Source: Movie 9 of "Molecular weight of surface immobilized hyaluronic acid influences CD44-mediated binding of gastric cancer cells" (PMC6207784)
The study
The authors coat tissue culture polystyrene (TCPS) with a layer of poly-L-lysine (PLL) followed by a layer of hyaluronic acid (HA) of 6.4, 752 or 1500 kDa, and test how two human gastric cancer cell lines, AGS and MKN45, behave on these surfaces. HA is a ligand of the cell surface receptor CD44.

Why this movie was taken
It belongs to a live single-cell motility assay, with one movie per cell line and surface. This one shows MKN45 cells on PLL without HA, a control surface; bare TCPS is the other control. Single panel, greyscale transmitted light on an inverted microscope, with no fluorescent marker described. Cells were kept at 37 °C in 5% CO2. The methods give a 40X image every 1 min for 60 min, but the file has about 122 distinct frames, so the real time per frame is unsure. No clock or scale bar is visible in the first and last frames. Time since seeding is not stated for this assay.

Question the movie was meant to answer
Do individual MKN45 cells move on a PLL surface without HA, and if so how far and in what way?

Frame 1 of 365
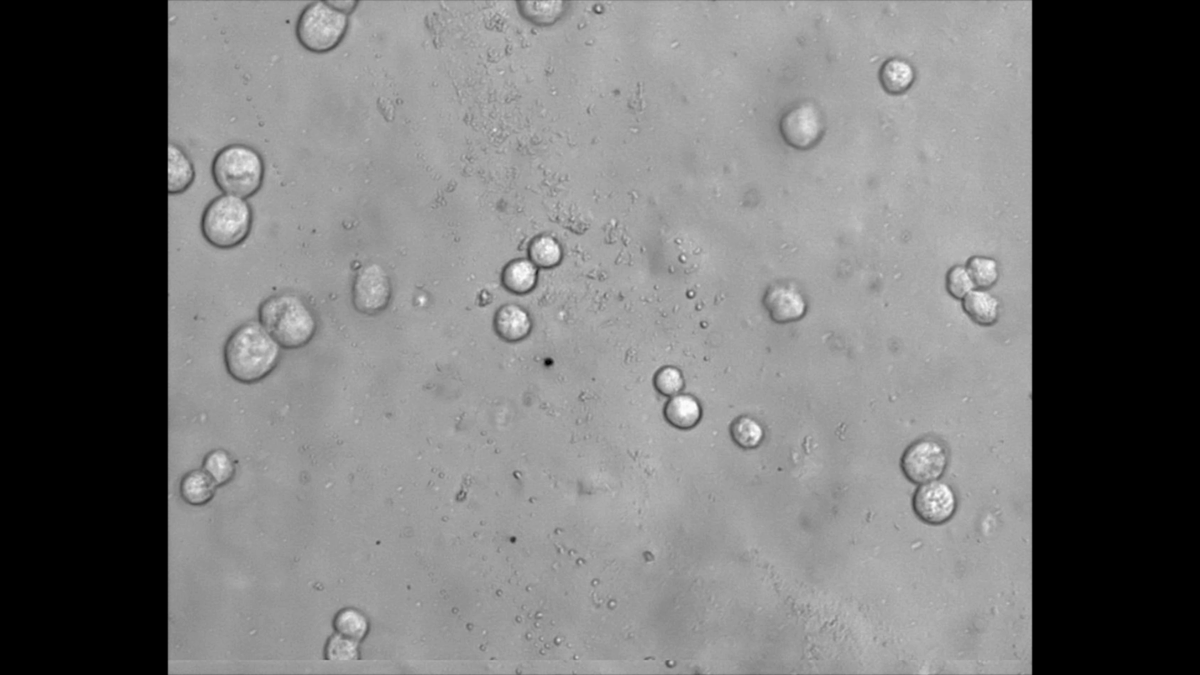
MKN45 cells, from a poorly differentiated human gastric carcinoma, sit here on poly-L-lysine, a polycation that holds the negatively charged cell surface electrostatically. PLL is not itself a ligand for integrins or CD44, although adsorbed serum or cell-secreted proteins could supply some. To crawl, a cell must push out an actin-driven protrusion, anchor it, and pull its body forward with actomyosin while releasing its rear. With no HA layer for CD44 to bind, this control tests whether charge-based attachment alone supports such movement.

At the start the cells are unspread and show no front-rear polarity. Nearly all are round with smooth, sharp margins, and none shows a clear lamellipodium or trailing tail, so cortical tension seems to dominate over adhesion. MKN45 is known to grow loosely attached and rounded, so this need not mean poor health or recent seeding. Many cells sit in pairs or a trio, which could be recent daughters or cells that stuck together. Cell size varies widely, and some small, granular cells may be less healthy. One large paired cell has a dark band across its middle, possibly a metaphase plate, though without a DNA label this is a guess. A single frame cannot show whether any cell moves.

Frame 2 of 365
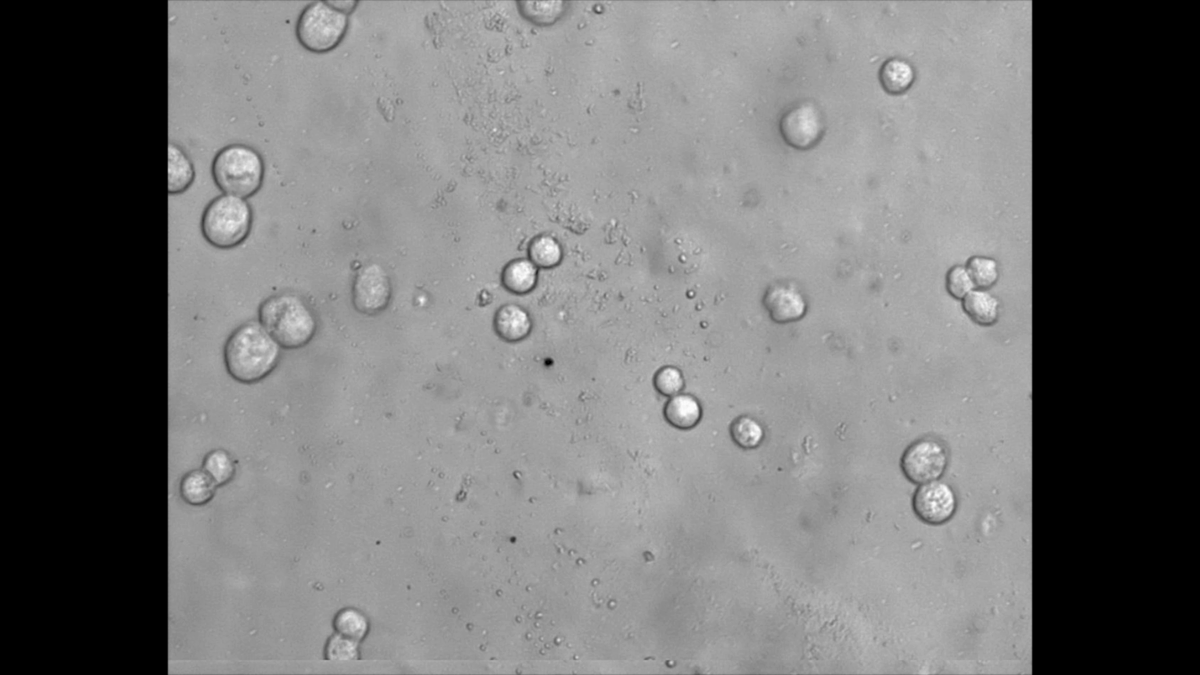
The MKN45 cells do nothing over this step because no time has passed: the recording brings in a new image only every six file frames, and this frame shows the first image again. Six frames per image gives 61 images across the file, which matches one image per minute for 60 minutes. The unchanged positions, round outlines and contacts therefore carry no information about motility or about how firmly the charge-based attachment to PLL holds. Crawling carcinoma cells on other substrates often cover only a fraction of a micrometre to about a micrometre in a minute, so even a true one-minute step could look still. The dark band in the large paired cell is likewise untested.

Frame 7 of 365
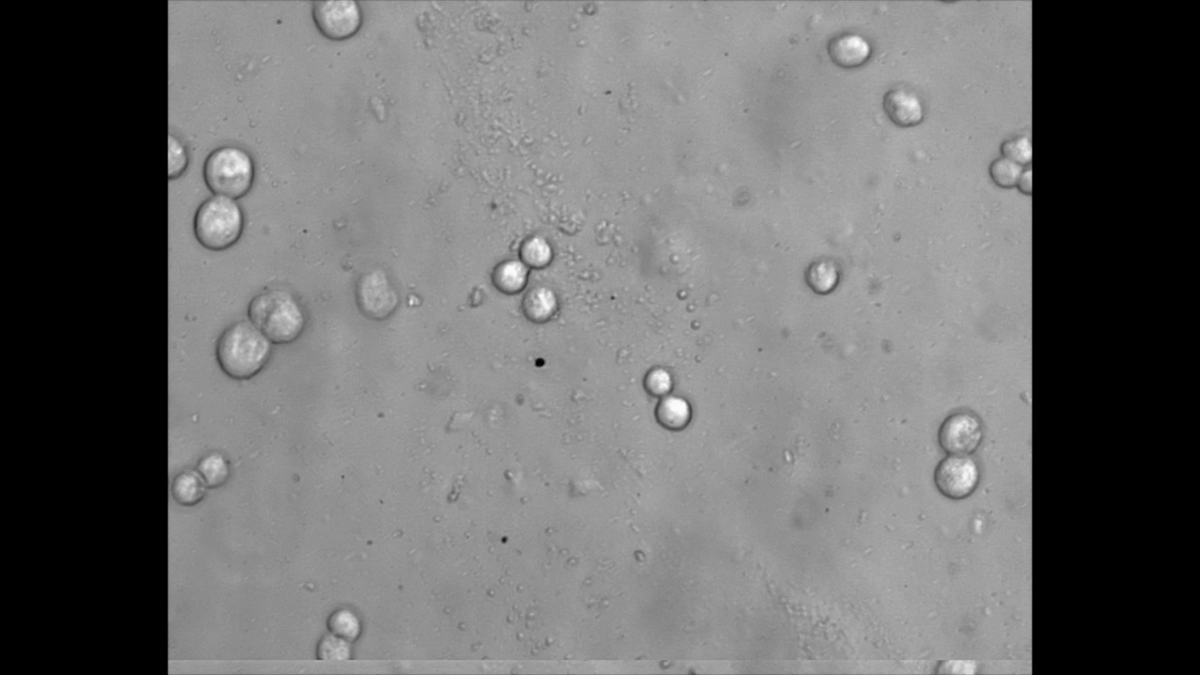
The MKN45 cells split into two groups here: some stay held on the PLL, while others are loose enough to be carried along. Relative to the surface debris (which itself shifts slightly, as the stage drifts), the large pairs on one side and the small central pair keep their places. The large pair on the opposite side travels about one cell diameter while still joined, and a nearby single cell moves a similar distance in the same direction. The trio goes about three times as far and rotates as a unit. A lone cell beside the central pair also shifts about one diameter that way and comes to rest against it or just short of it, a trio made by contact rather than division.

The displaced cells stay round, with no visible lamellipodium or tail. In a single recorded step, probably one minute, this is far faster than typical carcinoma crawling, and unconnected cells share one direction, so drift or rolling in the medium is likelier than actomyosin traction. Several isolated cells cannot be matched with confidence. Not all cells are firmly attached.

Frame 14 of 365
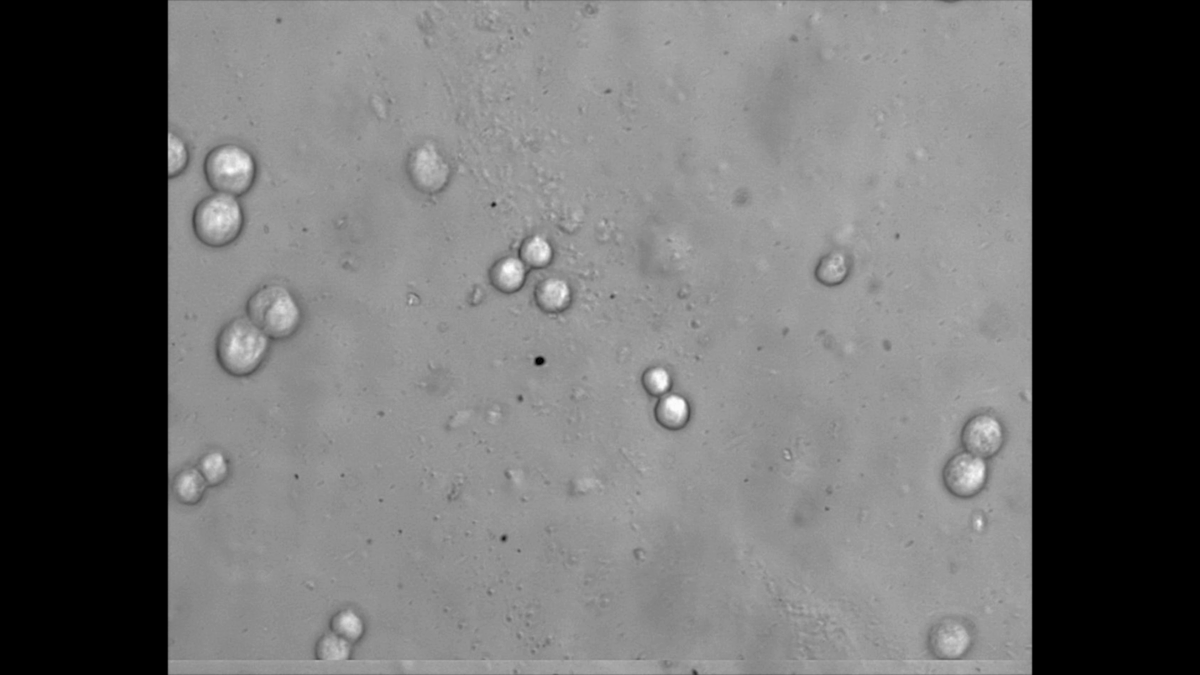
The MKN45 cells remain split between held and loose, and the loose ones still move more like carried objects than crawling cells. The two large pairs, the small central pair and the smaller edge pairs barely shift relative to the surface debris. The opposite large pair swings round its shared contact and shifts by less than a cell diameter, still joined. A large granular single cell, if matched correctly, jumps about three diameters, while the distant trio, two nearby singles and a cell at the field edge are gone, probably carried out of view. Most traceable displacements share a rough direction, which favours fluid drift over independently steered migration.

The newcomer beside the central pair has separated again, so the trio noted earlier was only a passing contact without lasting adhesion. MKN45 is reported to carry an E-cadherin mutation, which could contribute. One isolated cell moves slightly and becomes angular; cortical contraction or rolling could explain this, but it shows no clear lamellipodium.

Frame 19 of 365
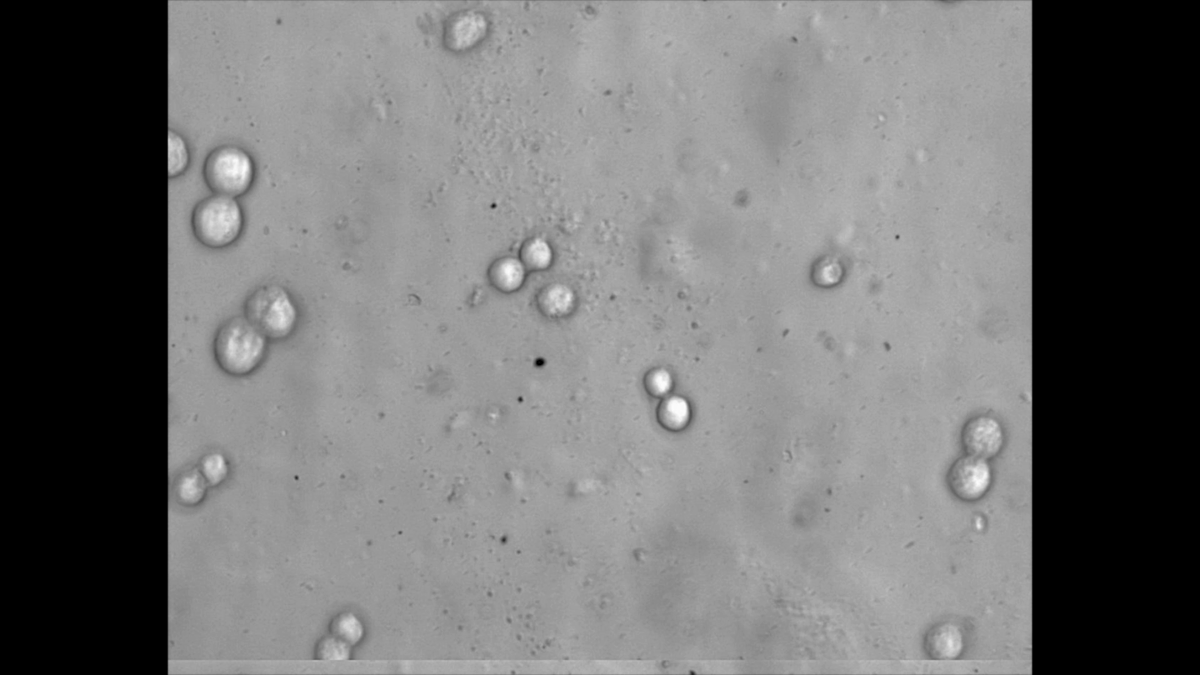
The MKN45 cells still show no coordinated crawling; the main event is one weakly held cell travelling far while most neighbours stay put. The large granular single cell, if it is the same one, moves about three diameters toward the field edge, similar to its previous jump. It remains compact, with no visible lamellipodium or retraction tail, so passive rolling or transport in the medium is still likelier than traction on PLL.

The small movements do not share that cell's direction, which weakens the earlier case for a uniform drift. The single cell beside the central pair edges further away, the lone cell shifts slightly the other way and becomes rounder, and one partner in the mobile large pair swings a little around the still-intact contact. These cells are probably tethered at small contacts that permit rocking or pivoting, perhaps under uneven local flow. The lone cell's return to a rounder outline argues against a sustained protrusion, though its earlier angular shape could also have reflected its orientation.

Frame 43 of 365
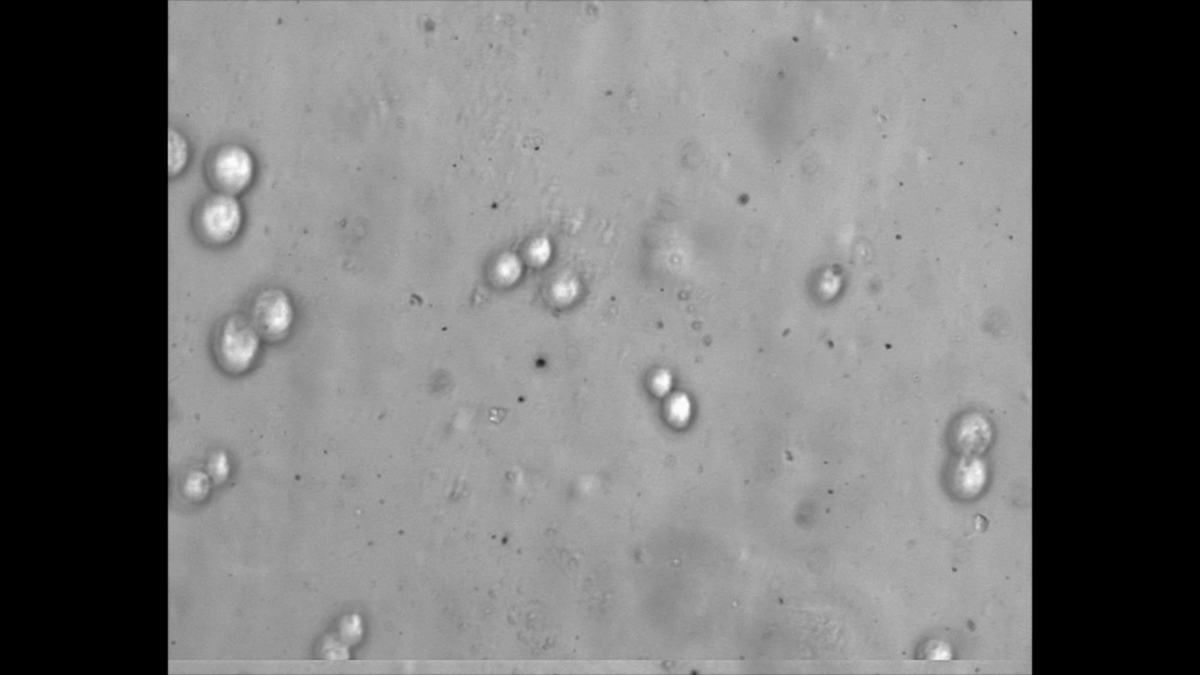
The MKN45 cells stay mostly anchored and pivot or shift a little rather than crawling. The mobile large pair swings toward alignment with the field's long side edge, mainly because its upper partner moves about a quarter of a diameter late in the interval while the contact holds. The single cell beside the central pair shifts by a similar amount, and the large left-hand pairs hardly move.

The loose granular cell leaves the field, while a single cell at the opposite edge slides partly out the other way. With the debris nearly fixed, stage movement cannot explain these opposing paths; uneven local flow or weak, independent detachment probably can, though slow active movement of the edge cell is not excluded.

The lone cell creeps nearly half a diameter and becomes elongated. A small ring-like spot that already lay over the cell at the start ends up as a dark knob at its trailing margin, because the body slides out from under it and the focus changes. It is therefore not a newly formed bleb; debris or a fixed point of attachment fits better. The focus shift also makes all the cells' centres look brighter and their outlines altered, so I would not read spreading or contraction from it.

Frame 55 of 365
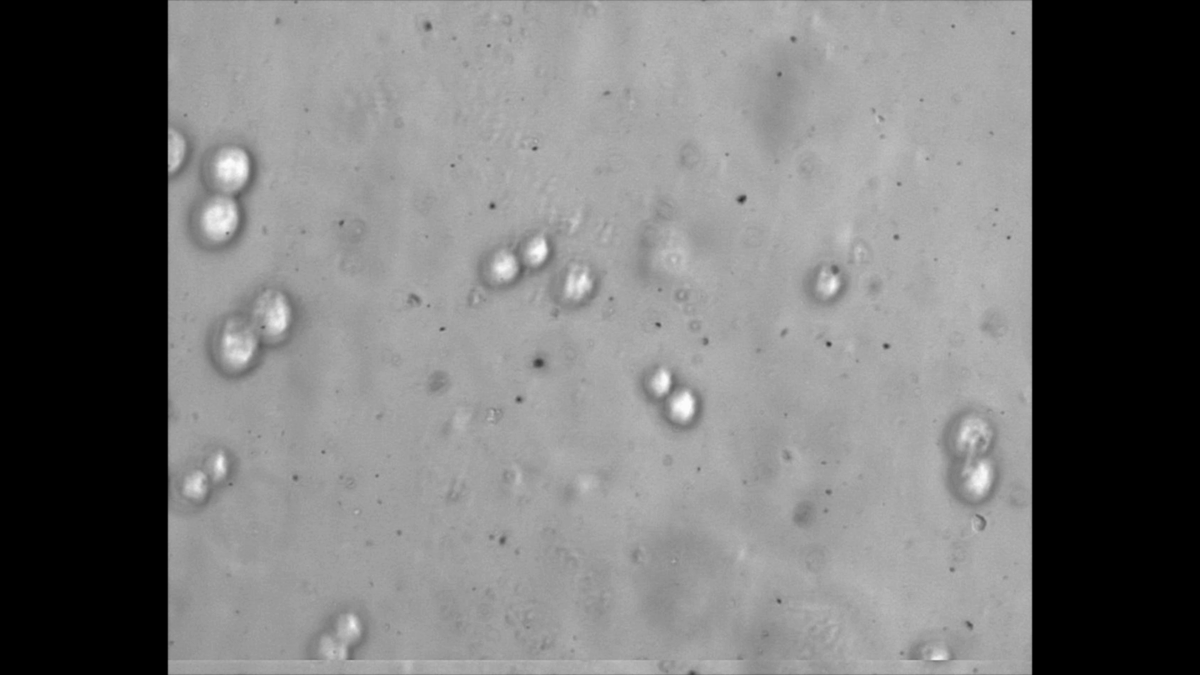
The loosely held MKN45 cells sit almost still for most of this interval, then several lurch together late on. The single cell beside the central pair jumps roughly a third to a half of a diameter away from it, and its internal granularity changes, so it probably rolled. In the same short step, one partner of the neighbouring small pair and the lower partner of the mobile large pair swing about their intact contacts in broadly the same direction. The large left-hand pairs and nearest debris do not follow, so this is not stage movement.

Such synchrony among unconnected cells favours a shared push, probably from fluid, acting on weak points of attachment to PLL. Crawling should instead give independently timed, sustained steps, and no lamellipodium or tail is visible.

The lone cell stays put and keeps its knob, which makes a short-lived bleb less likely and adhering debris or a stable surface feature more plausible.

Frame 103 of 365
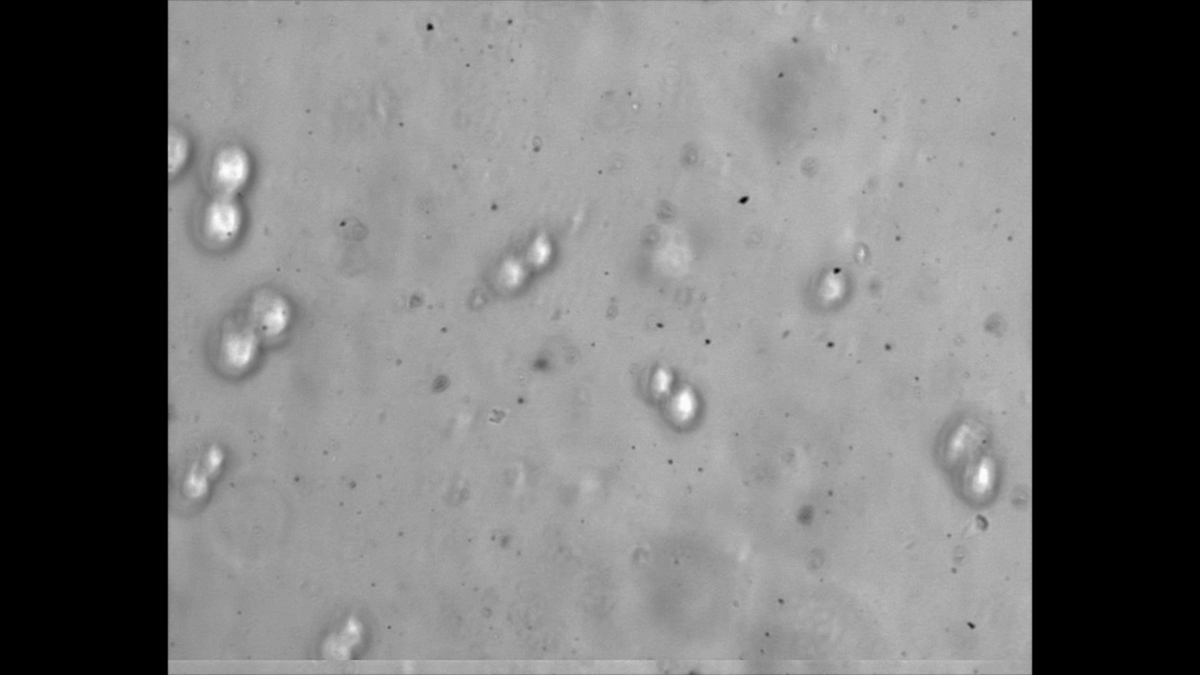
The single MKN45 cell that had been edging away from the central pair loses its hold on PLL and is swept out of the field. It shifts only slightly at first, then covers between about one and four diameters per minute along a gently curved path, passing the lone cell without sticking. It stays compact, with no visible lamellipodium or tail, and its abrupt speed-up fits a last tether failing under fluid drag better than crawling. The partly visible edge cell moves in a similar direction at about the same time and disappears, supporting a shared push.

The held pairs turn slowly instead. In the small pair below the large left-hand pairs, the upper partner creeps around the lower one, turning the pair by roughly 15 to 20 degrees over most of the interval, and the central pair turns by a smaller amount as its lower partner shifts. Such gradual turning differs from the sudden sweep, so tension at the cell contacts is possible alongside weak uneven flow, although the changing focus makes the angles approximate.

The lone cell's knob sharpens together with surface debris as focus changes and stays fixed relative to it while the cell body shifts slightly. It is therefore probably debris on or near the substrate rather than a bleb.

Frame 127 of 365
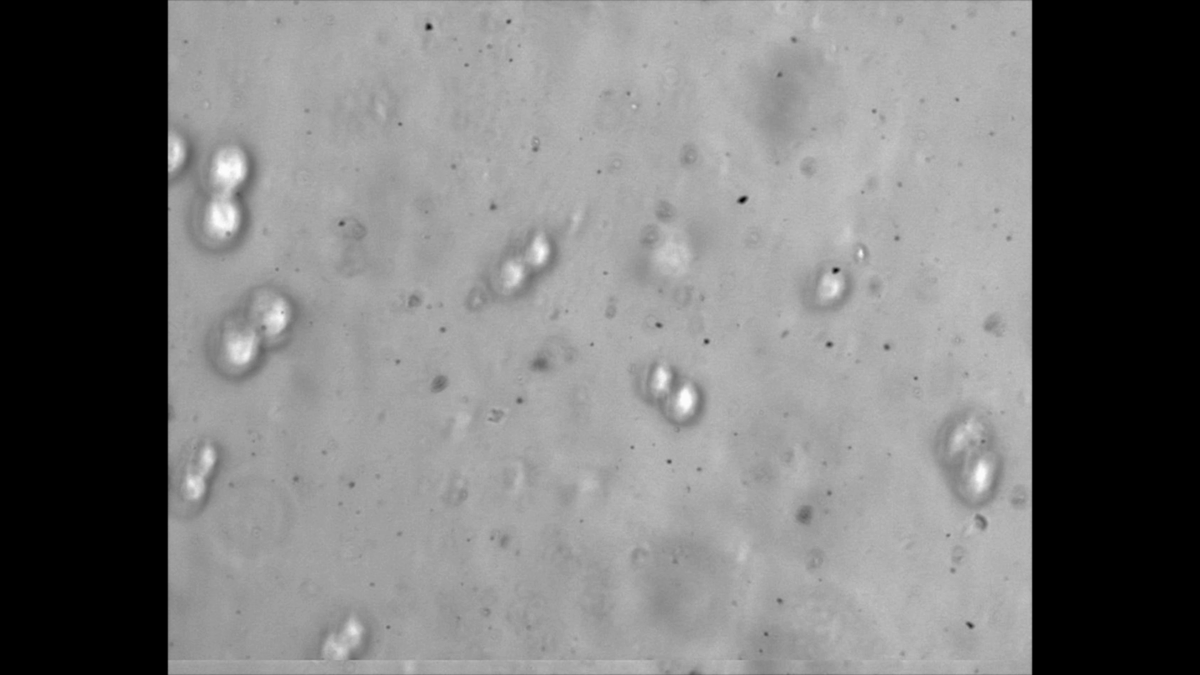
The MKN45 cells still in view are now almost all held in place on the PLL, and the remaining movement is pivoting within pairs, with no crawling. The small pair below the large left-hand pairs does the clearest thing. Its upper partner continues the slow swing it had already begun, moving toward the field edge by about a sixth of its diameter, mostly early, while the lower partner barely moves and the contact holds. One partner is probably anchored better than the other.

The mobile large pair shows no measurable rotation over this interval, and the central pair also keeps its angle to within a few degrees. One pair turning while the others rest argues against a common push and fits uneven local flow or cortical tension at that pair's contact.

The lone cell and large left-hand pairs stay put, and no cell shows a lamellipodium or cleavage furrow. With the loosest cells already gone, this calm partly reflects which cells remain, not necessarily strengthening adhesion.

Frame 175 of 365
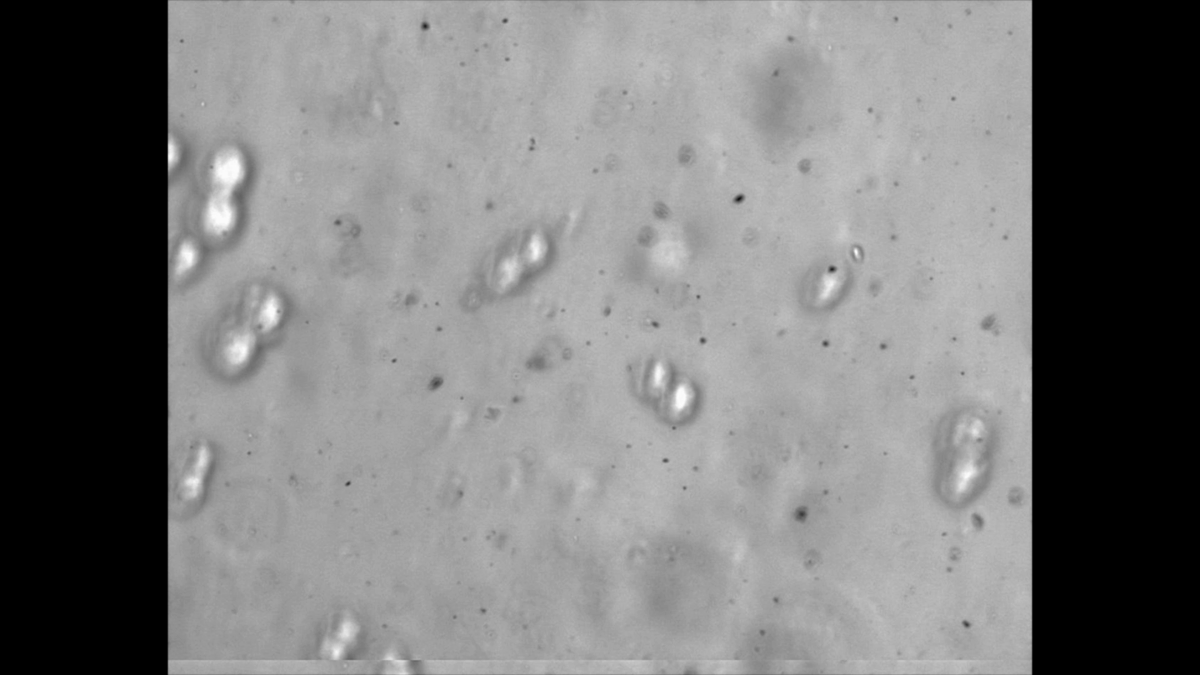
Another loose MKN45 cell is carried into view and then stops on the PLL beside the large left-hand pairs, so loosely held cells can regain a hold. It appears between one image and the next, partway through the interval, close against the nearer pair's lower partner, and then barely moves relative to the debris. Direct attachment to PLL, contact with the neighbour or simply slack flow could have stopped it. Its arrival path was not captured, but such a quick entry followed by rest fits passive transport better than steady crawling.

Late on, the lower partner of the mobile large pair swings about a quarter of a diameter inward over two successive images while its partner and their contact hold. Another cell enters at the lower field edge only in the second of these, so a local flow pulse may have moved both, but the match in time is loose. The large left-hand pairs and central pair hold, and the lone cell's elongated look coincides with a focus change. No lamellipodium is visible.

